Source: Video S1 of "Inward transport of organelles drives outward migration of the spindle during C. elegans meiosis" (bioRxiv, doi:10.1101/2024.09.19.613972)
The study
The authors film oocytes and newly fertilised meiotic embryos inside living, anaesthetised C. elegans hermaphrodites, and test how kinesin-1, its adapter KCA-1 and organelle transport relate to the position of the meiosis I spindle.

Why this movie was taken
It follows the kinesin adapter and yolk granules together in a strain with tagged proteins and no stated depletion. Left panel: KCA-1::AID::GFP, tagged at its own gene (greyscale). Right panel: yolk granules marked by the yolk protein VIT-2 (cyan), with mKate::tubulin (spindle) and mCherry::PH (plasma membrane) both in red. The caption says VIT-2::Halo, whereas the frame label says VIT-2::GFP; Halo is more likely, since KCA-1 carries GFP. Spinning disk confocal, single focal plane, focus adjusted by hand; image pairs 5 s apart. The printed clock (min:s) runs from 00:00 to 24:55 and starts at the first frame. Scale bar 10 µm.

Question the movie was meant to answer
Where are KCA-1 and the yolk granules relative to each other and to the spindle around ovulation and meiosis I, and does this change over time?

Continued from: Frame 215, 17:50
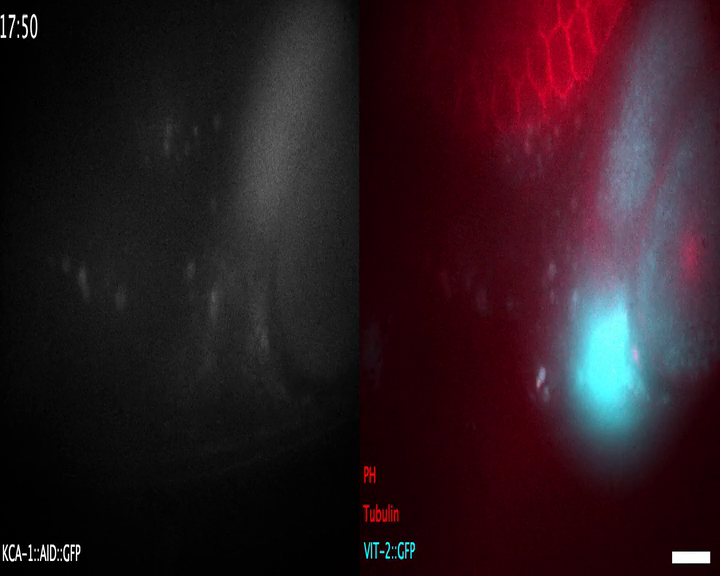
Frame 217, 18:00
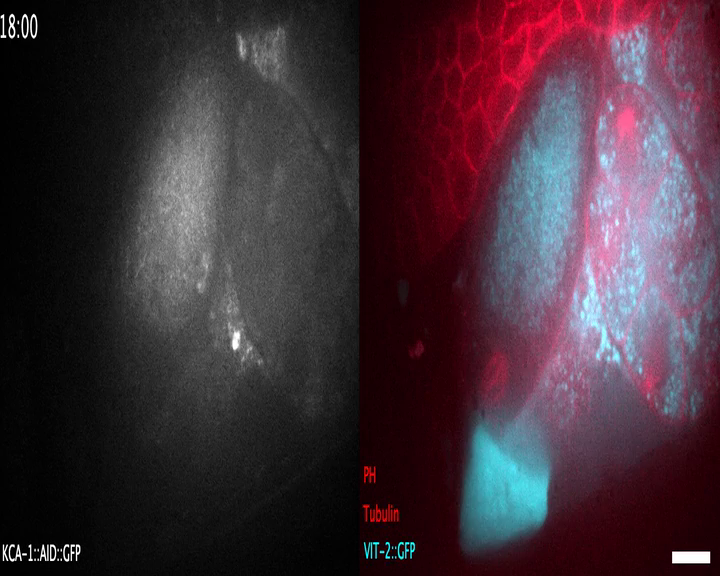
The ovulated cell now shows its meiosis I spindle as a fibrous barrel about 7 µm long and 5.5 µm wide, inside the yolk-poor trailing end. It appears at 17:55 in tubulin/PH and keeps its place at 18:00. Refocusing and re-centring revealed it, so this does not time its final organisation, but lengthwise fibres now replace the earlier lobed patch. It is close to the cortex: its edge lies about 3 µm from the membrane curving round the trailing end, in this section.

At 18:00, yolk is packed into a central mass with a yolk-poor rim, strongly supporting inward packing. KCA-1 still fills the same region but has lost its granular pattern. Before ovulation coarse KCA-1 patches matched the yolk granules; now, in sharp focus, KCA-1 is a fine, smooth texture that no longer follows them, although yolk stays packed. KCA-1 has therefore probably come off the yolk, at a moment hidden by the blurred views since about 15:00. Other work reports that KCA-1 switches from vesicles to filaments shortly after ovulation (PMC13692239).

The older embryo is already cleaving: membranes divide it, and its compact tubulin patch is probably a centrosome or mitotic spindle. Its yolk is scattered to its edges with little KCA-1, fitting loss of KCA-1 from yolk earlier in development.

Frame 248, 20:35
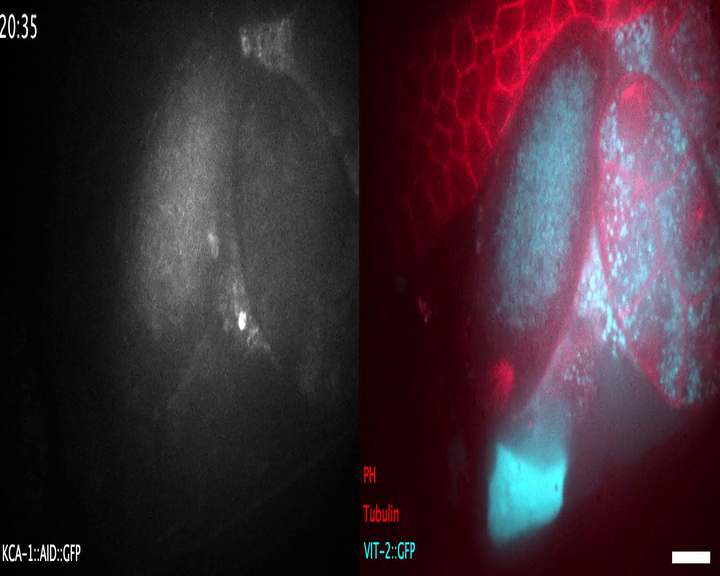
The meiosis I spindle stays in the yolk-poor trailing end, near the cortex, with no rotation, chromosome separation or further migration. At 18:50 it is a barrel about 7 × 5 µm with brighter edges and a fainter middle; by 20:35 it looks about 5 × 4 µm, with its brightest tubulin gathered toward one end. True shortening precedes anaphase, but other work finds the metaphase spindle holding its length for about 7 min after ovulation (PMC12475937), and this cell left the presumed spermatheca only about 3 min ago. A spindle tilting or drifting through the focal plane is therefore the likelier explanation.

Yolk stays packed centrally and the cell keeps its oval shape, so its exit seems essentially finished. KCA-1 occupies the same region as a fine, partly fibrous network that does not follow the yolk granules, so its separation from yolk persists through metaphase. When frames are averaged, a very faint KCA-1 signal also outlines the spindle, where it was absent at 13:05–14:45. KCA-1 is known to reach the metaphase spindle (PMC12475937), but here it is only just above the surrounding cytoplasm.

The older embryo's internal membranes become clearer while its lower tubulin focus fades, perhaps reflecting mitotic exit and cytokinesis, although focus also contributes. Its KCA-1 remains weak.

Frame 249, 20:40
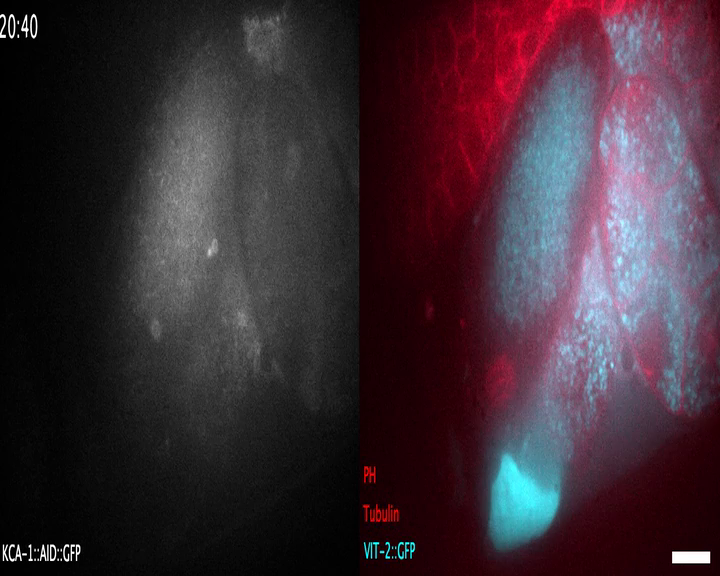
The ovulated cell makes no identifiable meiotic step in these 5 s, but the new view shows that its spindle has not shortened. The germline membranes blur and deeper or shallower tissue sharpens, so the focal plane has changed, and in this section the dimmer, mottled tubulin mass measures about 7 × 5.5 µm, the same as at 18:00. The smaller outline at 20:35 was therefore a partial slice, and the spindle is still in metaphase as far as its length shows. It stays in the yolk-poor trailing end, with no rotation, chromosome separation or migration resolved.

Yolk and KCA-1 keep the same central region in the new plane, so yolk packing away from the spindle is not a feature of one section. KCA-1 remains fine-textured and only weakly related to the yolk granules, so its departure from yolk is not a feature of one section either.

The tissue between this cell, the embryo and the intense VIT-2 body now shows many VIT-2 granules and weak KCA-1-channel haze. It may be intestine, which makes vitellogenin and has autofluorescent granules, with the intense body as secreted yolk beside it. Ring-like spots in the KCA-1 channel lack clear VIT-2 partners and remain unidentified.

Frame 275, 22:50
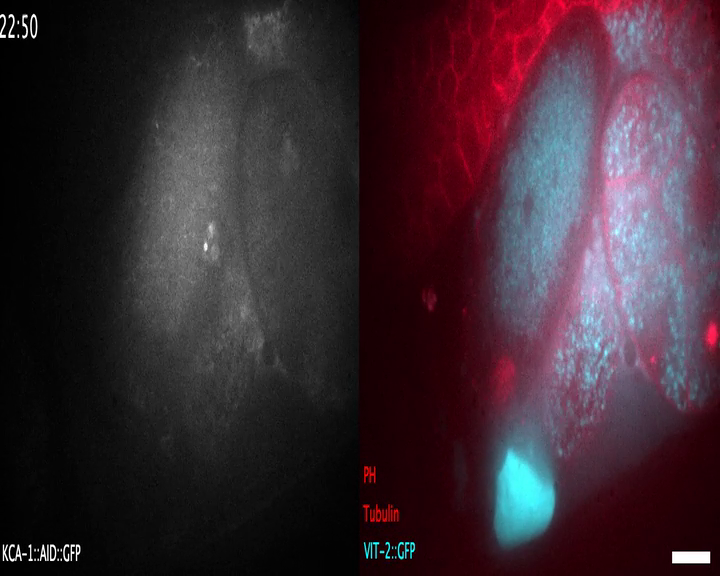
The meiosis I spindle keeps its metaphase length for most of this interval and then appears smaller. It measures about 7 × 5 µm until about 22:00, narrows from about 22:20, and is about 5.5 × 4.5 µm at 22:50, with its brightest signal in a tighter core. This could be the start of the shortening that precedes anaphase, or tilt and drift through focus. It stays in the yolk-poor trailing end, with no rotation, chromosome separation or migration resolved.

KCA-1 is spread through the yolk region as a fine haze with a few thin curved filaments, best seen around 21:45, and it does not trace the yolk granules. Cytoplasmic microtubules are a likely track for such filaments, but they are not resolved in the tubulin signal. Averaged frames again show a faint KCA-1 patch on the spindle, strongest toward its outer side. Yolk stays packed without bound KCA-1, so keeping it inward may not need the adapter.

A small, round yolk-free pocket emerges within the central yolk mass from about 21:45 and persists. It might surround the sperm-derived chromatin, but without a DNA or sperm marker this is a guess.

In the older embryo, an intense tubulin focus becomes obvious by 21:25, probably a mitotic spindle or centrosome, and a membrane between blastomeres sharpens. Cell-cycle progress and focus could both contribute.

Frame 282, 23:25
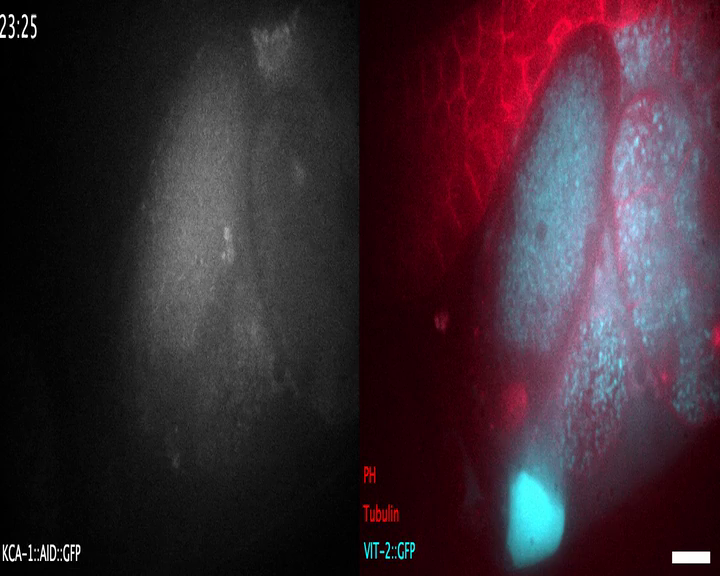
The meiosis I spindle shows no clear new step. It measures about 6 × 4.5 µm from 23:05 to 23:20 and is unchanged at 23:25, when it looks dimmer and rounder in a different focal section through the germline and the granular tissue; microtubule loss is not implied. It is smaller than the 7 µm seen until about 22:00, yet does not shorten further here, so approach to anaphase is possible but unproven. A spindle tilting or rotating could also look rounder, but no poles or separating chromosomes are resolved. The cell and its neighbours drift together by several micrometres, and the spindle keeps its place in the yolk-poor trailing end, so migration is not evident.

Yolk remains packed centrally. KCA-1 fills the same region as a fine haze that does not follow the granules, so it remains off the yolk. The small yolk-free pocket persists in the new section, so it extends through more than one plane; its content is unknown. The older embryo's intense tubulin focus drifts to the edge of view, and its KCA-1 stays weak.

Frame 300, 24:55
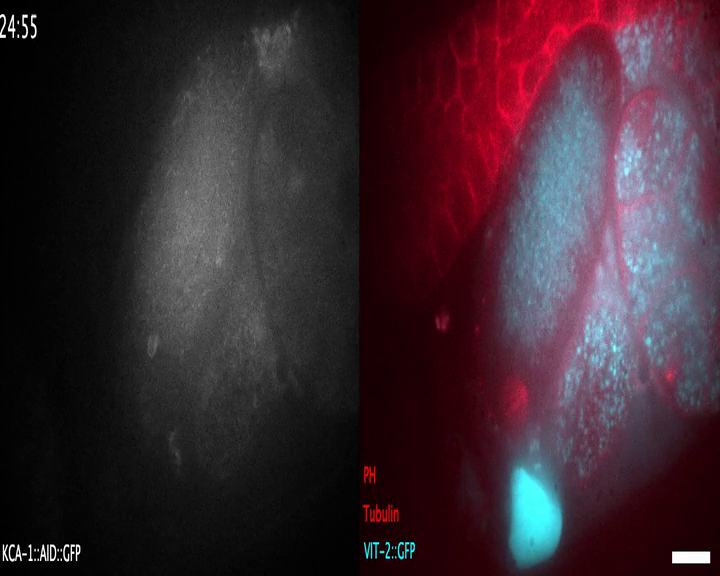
The meiosis I spindle holds its place to the end, and the movie stops before any visible anaphase or polar body release. It stays in the yolk-poor trailing end near the cortex as a compact oval. Its bright area shrinks modestly, from about 6 to about 5 µm long, while one bright streak of tubulin stands out from about 24:10. About seven minutes after leaving the spermatheca, this is when a metaphase spindle would be expected to begin shortening (PMC12475937), but drift through focus had mimicked shortening at 20:35, so it remains unconfirmed.

Yolk remains packed in the centre, while KCA-1 stays spread over the same region as a fine, partly filamentous haze that does not follow the granules. Averaged frames keep a faint KCA-1 patch over the outer part of the spindle. The adapter and the yolk have therefore stayed separate since the cell came back into focus at 18:00, without the yolk dispersing. Ring-like KCA-1-channel spots near the cell's edges come and go without VIT-2 partners, probably crossing focus, and their identity is unknown.

The small yolk-free pocket fades around 24:10 and is unrecognisable by 24:55; it may have filled with yolk or left the focal plane.

In the older embryo, a small tubulin focus beside a blastomere boundary brightens from 23:40, then dims at 24:55, perhaps a midbody or centrosome crossing focus. Its KCA-1 remains weak.

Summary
Oocyte maturation, ovulation and meiosis I accompany inward packing of yolk, followed by separation of KCA-1 from it. At 00:00 the older oocyte is probably at nuclear envelope breakdown, with diffuse tubulin in a central zone that excludes yolk and KCA-1. From about 07:00 to 11:20 the dense yolk border retreats steadily from about 3.5 to 7 µm from the spermathecal-side membrane, and KCA-1 retreats with it. By 11:40–11:55 the cell rounds up and tubulin condenses into a ragged array 8–10 µm across. Ovulation probably starts at about 12:30. At 13:05 a lobed prometaphase spindle 4–5 µm wide lies about 3.5 µm from the nearest membrane, and slightly closer by 14:45. From 16:30 the cell slides roughly 20 µm past a cleaving embryo, apparently into the uterus. At 17:55–18:00 a 7 × 5.5 µm spindle occupies the yolk-poor trailing end about 3 µm from the membrane, yolk is packed centrally, and KCA-1 is no longer granular. The spindle is still 7 µm long at 22:00 and about 5 µm at 24:55, without visible anaphase or polar body release. Kinesin-1 is known to be needed for such packing (PMC12598504), but nothing here tests it.

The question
Largely answered, with gaps. Before ovulation KCA-1 and yolk share coarse granular patches (00:00, 10:15), and fine patterns still match at 12:25. At 18:00, in sharp focus, that match has almost vanished: yolk remains a packed granular mass, while KCA-1 is a fine haze with thin filaments in the same region (21:45). So KCA-1 probably leaves the yolk between about 14:45 and 18:00, when the view was too blurred to time it. This agrees with reports that KCA-1 switches to filaments just after ovulation (PMC13692239). Both avoid the spindle at 13:05–14:45; later a faint KCA-1 signal appears on it in averaged frames. The spindle is near the cortex by 14:45 and at 18:00. Most of its path is hidden by refocusing, so packing and migration cannot be timed against each other. Missed channels at 13:05 and 14:50 carry no biology.

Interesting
1. Yolk stays packed for at least 7 min after KCA-1 has left it (18:00–24:55). Packing might be kept by crowding or by lack of outward transport rather than by attached motors. Fairly sure of the separation, less so of the reason. In the cleaving embryo yolk is scattered with little KCA-1, so dispersal comes later. Test: degrade KCA-1 acutely after spermathecal exit and measure yolk spread.

2. Inward packing starts about 5 min before ovulation (from about 07:00), so sperm entry is unlikely to trigger it; maturation signalling could. Fairly sure of the timing, since the retreat is gradual in both channels; less so of the trigger. Test: measure cortical yolk against envelope breakdown at fixed focus, in fertilisation-defective *spe-9* mothers, and after depleting KCA-1 or kinesin-1.

3. The organelle-poor side may persist: the tubulin-rich zone lies near the younger oocyte at 00:00 and 10:15, the bay faces it at 14:45, and the spindle sits in the trailing end at 18:00. Early polarity might thus set where the spindle ends up, leaving only a few micrometres to travel. Low to moderate confidence, since cell orientation was not tracked continuously. Test: track spindle, cortex and organelles in 3D through ovulation, then displace the nucleus beforehand.

